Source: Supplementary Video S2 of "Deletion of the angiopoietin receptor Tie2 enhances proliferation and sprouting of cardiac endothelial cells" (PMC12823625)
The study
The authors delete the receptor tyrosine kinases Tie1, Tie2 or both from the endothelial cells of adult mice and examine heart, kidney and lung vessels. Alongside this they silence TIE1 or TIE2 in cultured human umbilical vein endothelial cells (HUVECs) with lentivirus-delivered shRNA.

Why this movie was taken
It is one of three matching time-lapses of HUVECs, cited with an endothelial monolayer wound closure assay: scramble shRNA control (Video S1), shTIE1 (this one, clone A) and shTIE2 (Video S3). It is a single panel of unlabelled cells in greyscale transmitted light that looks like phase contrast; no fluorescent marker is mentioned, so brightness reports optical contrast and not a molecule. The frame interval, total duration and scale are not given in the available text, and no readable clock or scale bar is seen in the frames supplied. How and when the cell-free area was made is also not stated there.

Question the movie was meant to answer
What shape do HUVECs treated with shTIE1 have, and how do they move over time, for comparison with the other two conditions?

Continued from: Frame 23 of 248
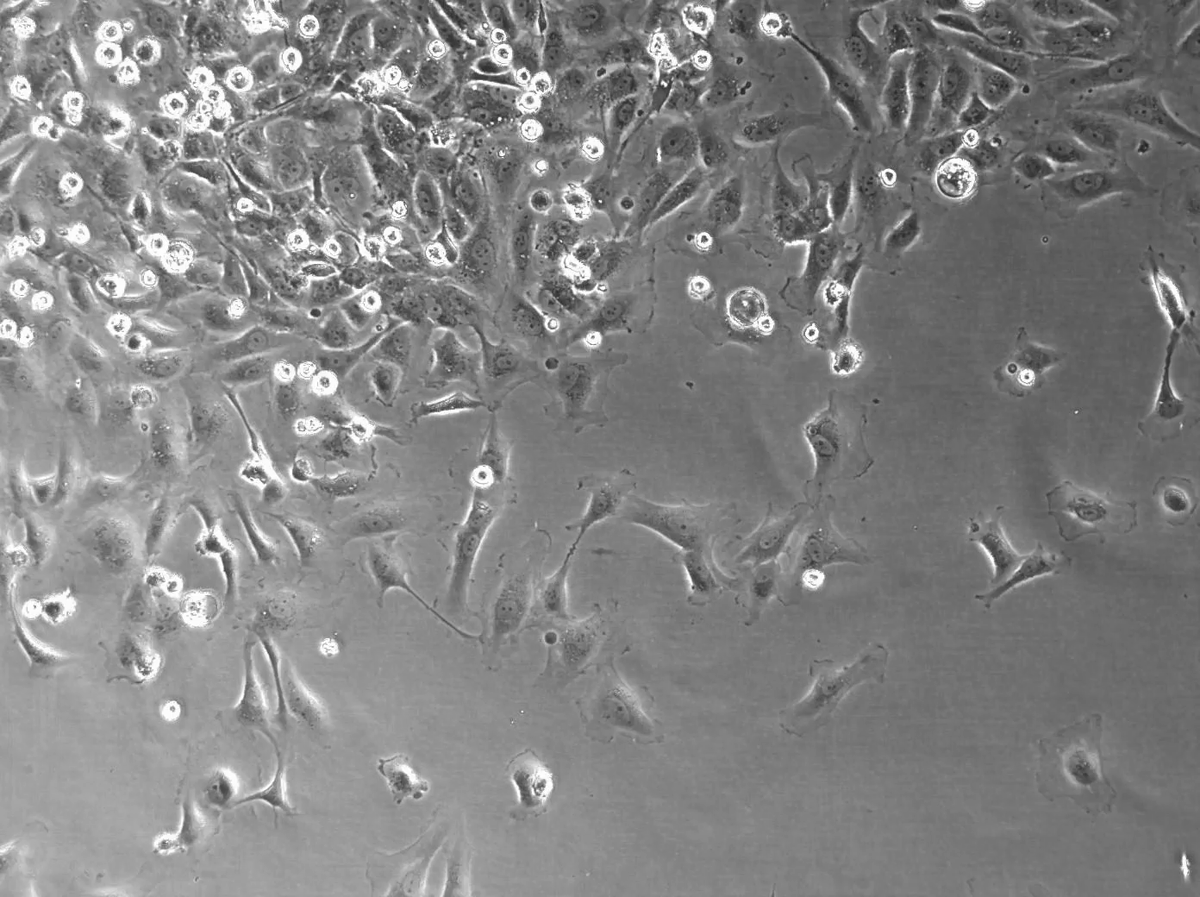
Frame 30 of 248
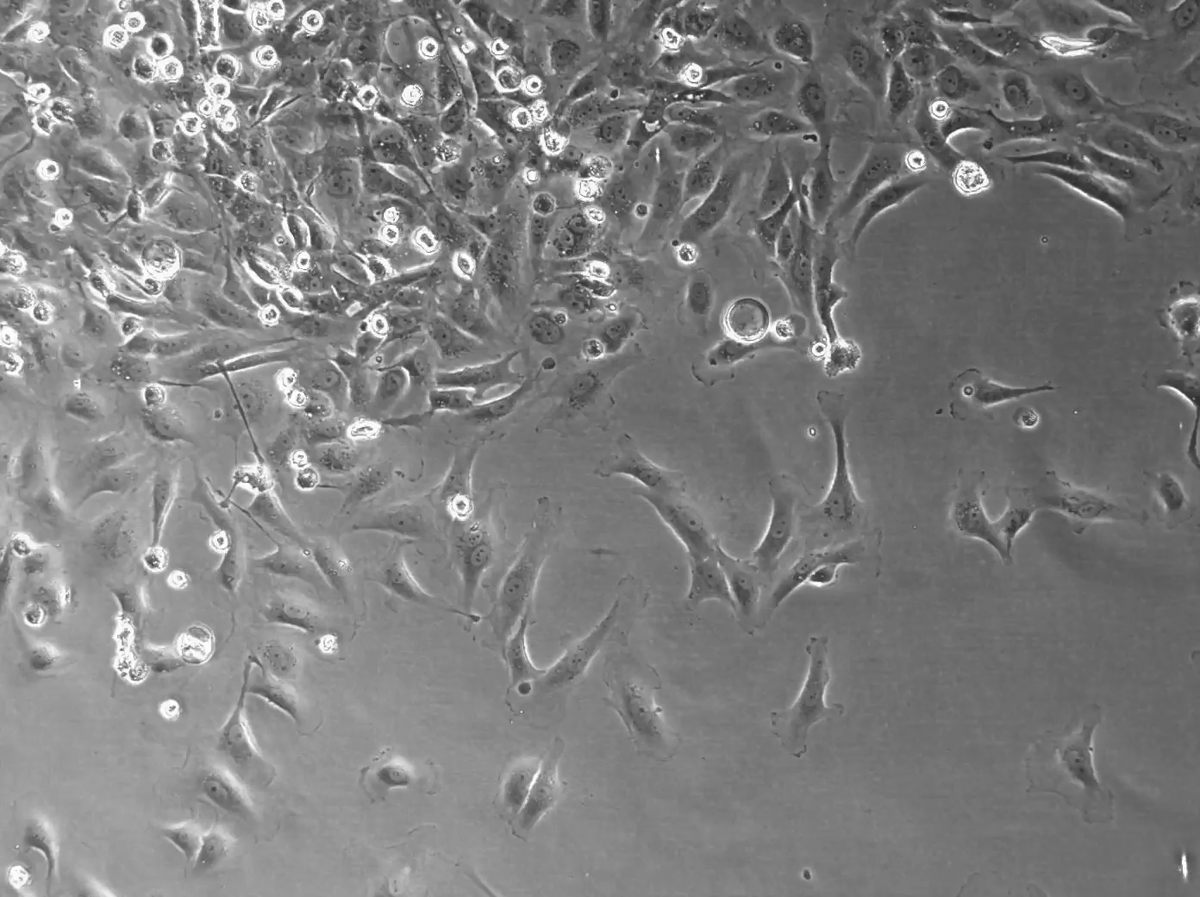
The loose cells are now settling into end-to-end arcs. The central neighbours form a continuous curved chain, after the thin strand tying them to the cells on the dense-patch side lets go. The former fan narrows into a long spindle whose body shifts toward that chain. At the far side, a disc lengthens and meets its neighbouring pair, but the dumbbell there comes apart, so turnover continues. Adhesion at the cell ends, loaded by actomyosin, probably favours these shapes. The upper group's border also curves inward as elongated cells line it, and its column re-forms over the same fixed tip.

Of the rounded lower cells, one spreads again as a single disc. The other two, which had been separate cells and had just come into contact, flatten side by side and end joined along a seam. Their shared outline is therefore best read as two neighbours meeting and spreading together, not as the daughters of one dividing cell.

The lone far disc elongates without contact, so neighbours are not required. The sheet fills gaps under persistent spheres, with little outward advance.

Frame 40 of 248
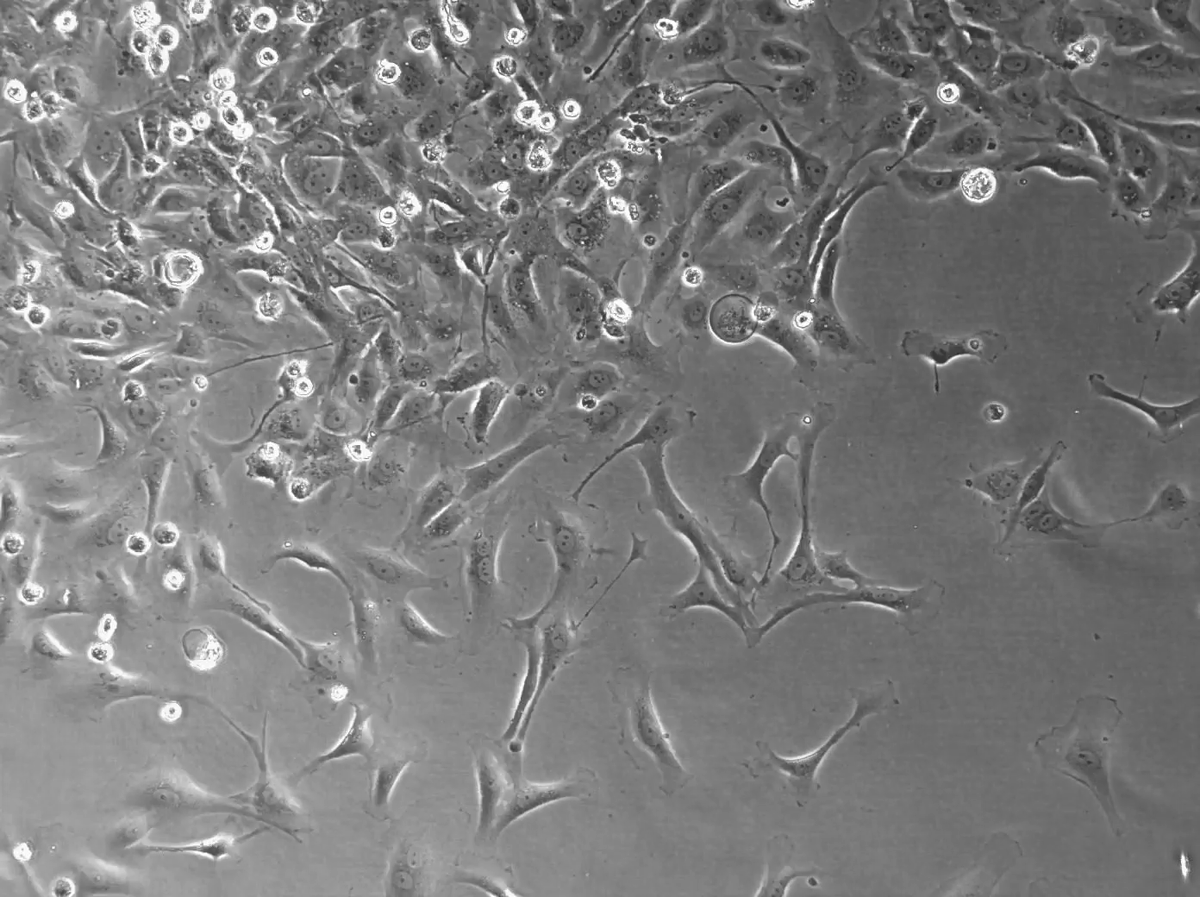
Some loose cells are now beginning to shift their bodies, where before they mostly reshaped in place. In the central chain, one arm's cell draws its body up toward the upper group and trails a thin tail. A lone cell on the far side contracts, drops its old tail and moves toward that group's border. Both shifts are short and fit front protrusion with slow rear release.

Axes remain revisable: the lone spindle below the chain broadens into a crescent, then lengthens along a new line. Links stay fragile too. A chain cell's process reaches the column's tip, then withdraws and re-extends short of it. One lower cell pulls away, leaving a thread to its old attachment point, probably a retraction fibre. The joined pair opens into a V but keeps one end in contact.

The column's rough tip has gone and a flat, broad-margined cell lies there; it probably respread, so that tip was not a permanent anchor. The dense patch and upper group now nearly merge.

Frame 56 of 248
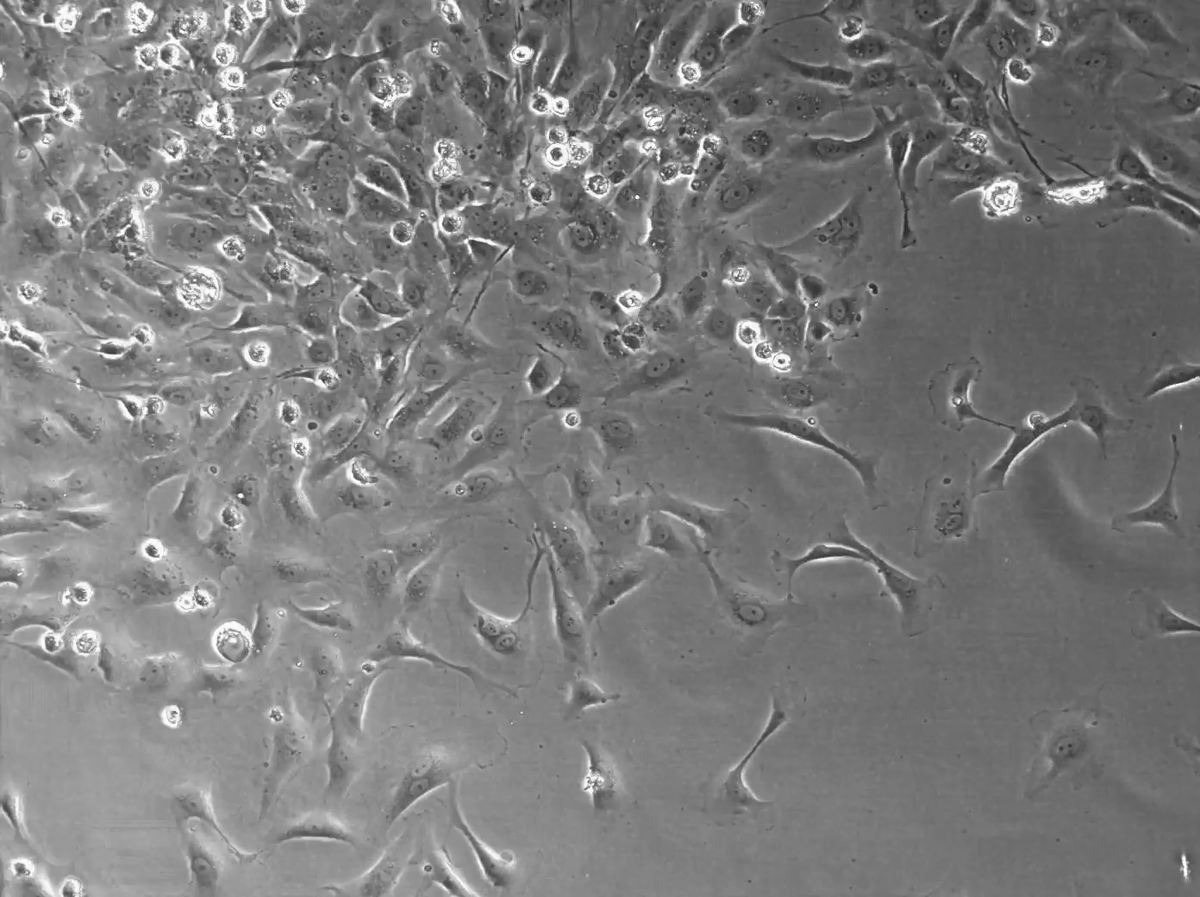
The loose cells are now moving their bodies clearly, but without lasting direction. The central chain reworks itself: its patch-side cells draw in beside the dense patch, the rest form a hanging arc, and that arc then parts, leaving one cell near the patch and a joined pair outside. The sheet's edge therefore advances here partly by taking up outlying cells. Such links were probably pulled apart by actomyosin tension faster than their junctions could mature.

The lone far cell first draws up tight and shifts outward, then turns back and settles farther from the upper group, so its earlier approach to that border was not sustained. Its three-cell neighbour cluster splits into an elongated strand and a separate broad cell. The outermost far cell lengthens, then spreads again almost in place, fitting repeated repolarisation.

Inside the patch, a diagonal bundle of slender cells loosens into flatter, broader ones, so cells still rearrange after contact. Whether reduced TIE1 favours this turnover needs the control.

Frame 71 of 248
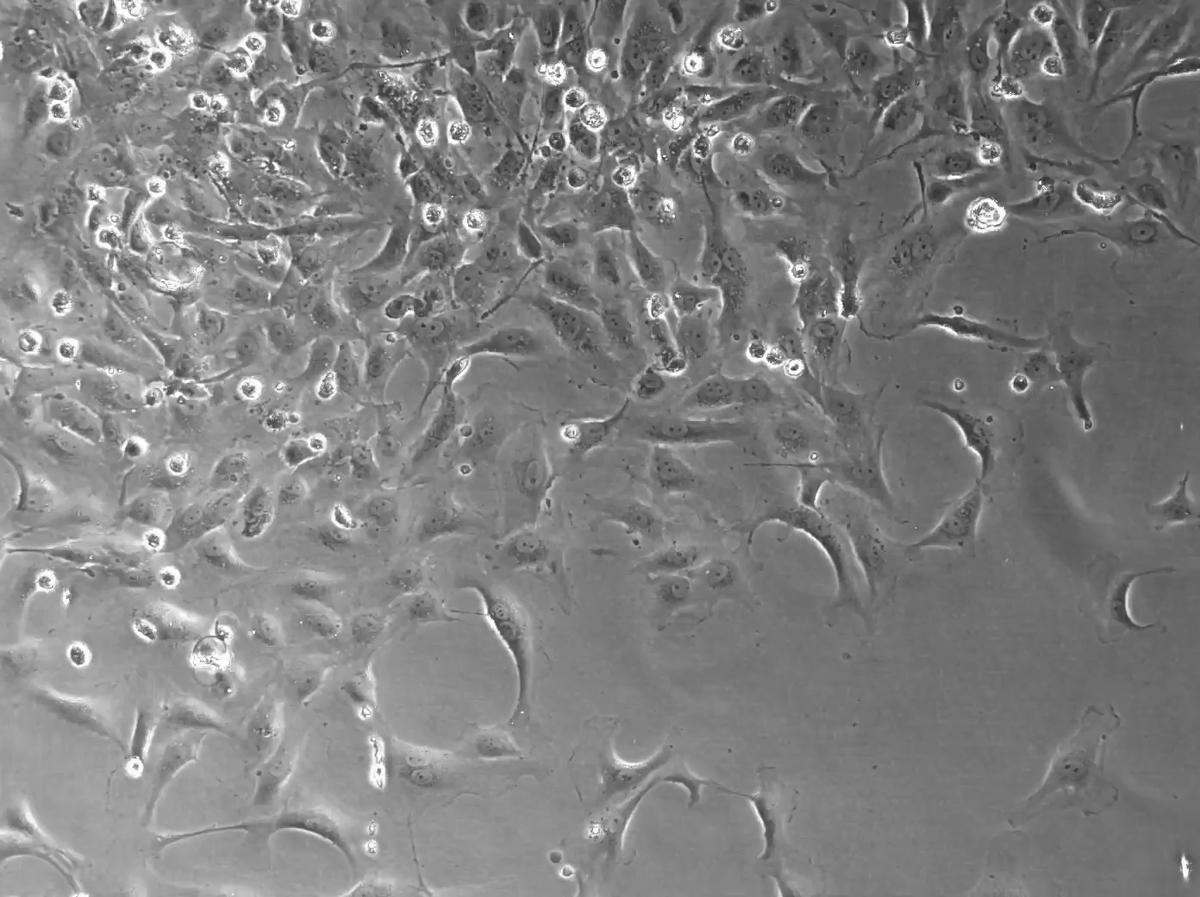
The sheet is now opening gaps as well as closing them, so contact between these cells has not yet become a stable monolayer. Inside the dense patch, neighbours pull apart around a smooth oval of bare surface; spreading cells then narrow it to a crescent, while other small gaps appear below. Such curved borders suggest actomyosin tension carried along free edges between anchored ends.

The loose cells build the same geometry on a larger scale. At the patch's lower edge, a long bowed cell and its neighbours now frame a wide, rounded space. One stretched vertical strand there instead collapses to a bright remnant with beads below, probably failed adhesion with retraction, possibly death.

The far cluster splits and re-forms as end-to-end arcs nearer the upper group, while nearby cells fill in the bay between that group and the patch. The formerly lone far cell turns back toward the upper group and stretches out to a neighbour. Advance thus still mixes spreading with incorporation of outliers. The outermost far cell, now the lone one on that side, changes outline but barely travels.

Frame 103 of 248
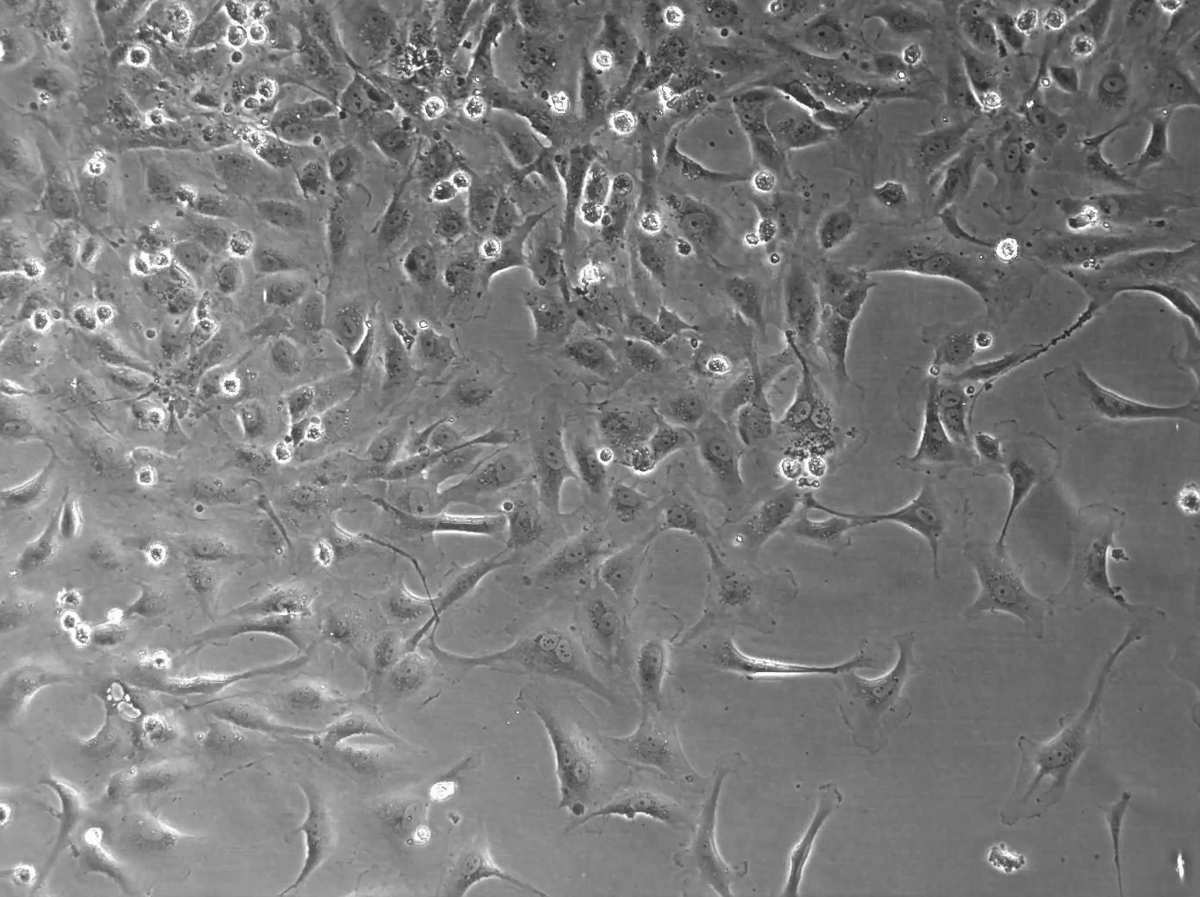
The endothelial front is now moving outward, no longer just filling its own gaps. The bowed cell first stretches into a thinner hoop around the rounded space at the patch's lower edge. That hoop then opens, and cells from the patch move into much of the space, carrying the front roughly one to two cell lengths into the central bare area. Probably the arc yielded to actomyosin tension, freeing its neighbours to protrude. The leaders remain loosely joined, as spindles and broad-tipped wedges touching at their ends.

Cohesion elsewhere stays unstable. Between the upper group and the patch, cells part to frame a large bay crossed by a straight, beaded strand, probably an overstretched process under load. Inside the patch old gaps close while a new one with concave edges opens.

The bright remnant of the collapsed strand never respreads, which favours death over mere retraction. The lone far cell repeatedly reshapes, now with one long process, but still barely travels, so outward displacement is clearer at the populated front.

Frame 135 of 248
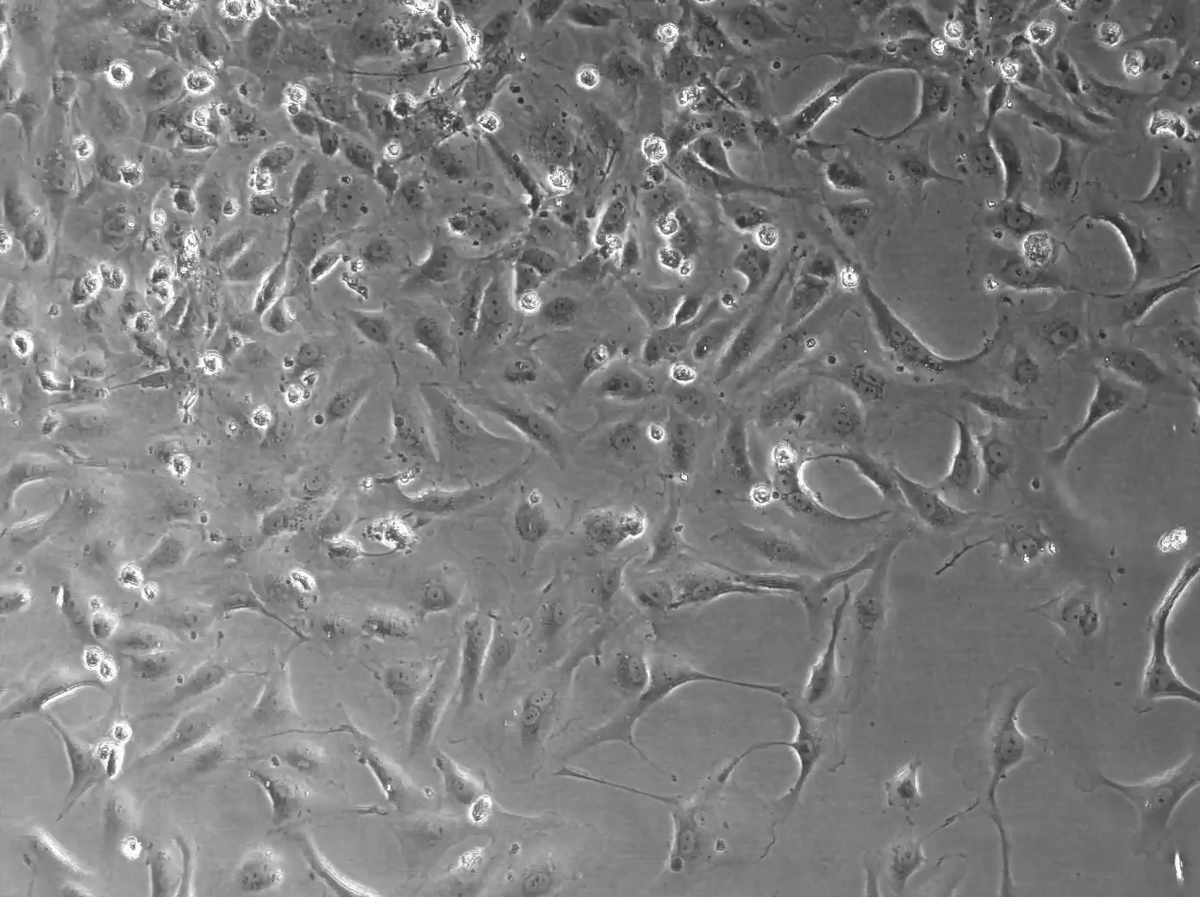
The endothelial front is pulling back and pushing out in turn, so it gains ground unevenly. Its leading spindles and wedges first draw together into long arcs close against the patch, leaving the central space emptier. Cells then reach out again, and they now form an open mesh of thin processes around rounded spaces. Probably actomyosin tension passes through these end-to-end contacts and hauls leaders back when their adhesions slip.

Coverage is steadier in the bay beside the upper group. The beaded strand disappears, and cells entering from both sides split the bay into smaller, smooth-edged gaps. Inside the patch, gaps still close and reopen among cells that part and flatten.

A stretched cell in the patch's lower half thins to a rod, shortens into a bright lens and rounds into a smooth sphere beside a freshly opened gap. It then appears to flatten again at the gap's edge while neighbours spread into the space. Soon afterwards a rough, clumped mass stands almost at the same place. Probably its end adhesions fail and briefly re-form; whether the second rounding is renewed contraction or early death is open. The lone far cell regrows a long tail but still barely travels.

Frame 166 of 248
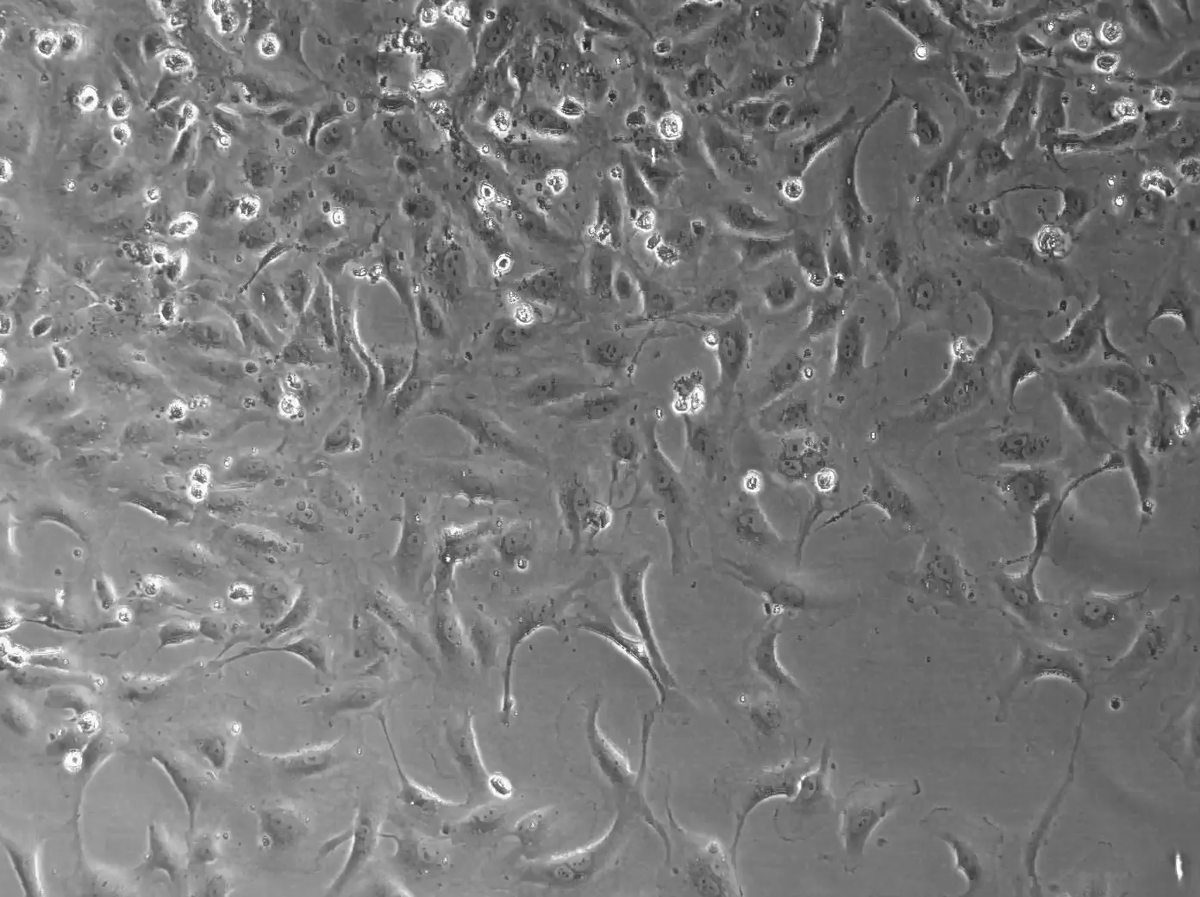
The sheet is consolidating at its upper side, while its central front turns over without gaining much ground. Cells entering from both flanks close most of the large bay between the upper group and the patch. New gaps open nearby, one crossed by a stretched strand, but these shrink too, so filling now outpaces rupture there.

Deep in the patch, two small openings merge into one smooth, round gap that lasts for nearly twenty frames before neighbours spread across it. As it shuts, another opens just below. Slender cells line up in parallel beside this second gap, then bow around it, probably as actomyosin tension shifts from one weak set of contacts to the next. High density alone has therefore not stabilised the layer, and some breaches are slow to heal.

At the central front, the mesh breaks up, and new wedges and crossed spindles replace it. A column from the upper group reaches down toward the lone far cell, which arches, trails a long tail and shifts modestly toward that group. Open space is thus also being bridged from the far side.

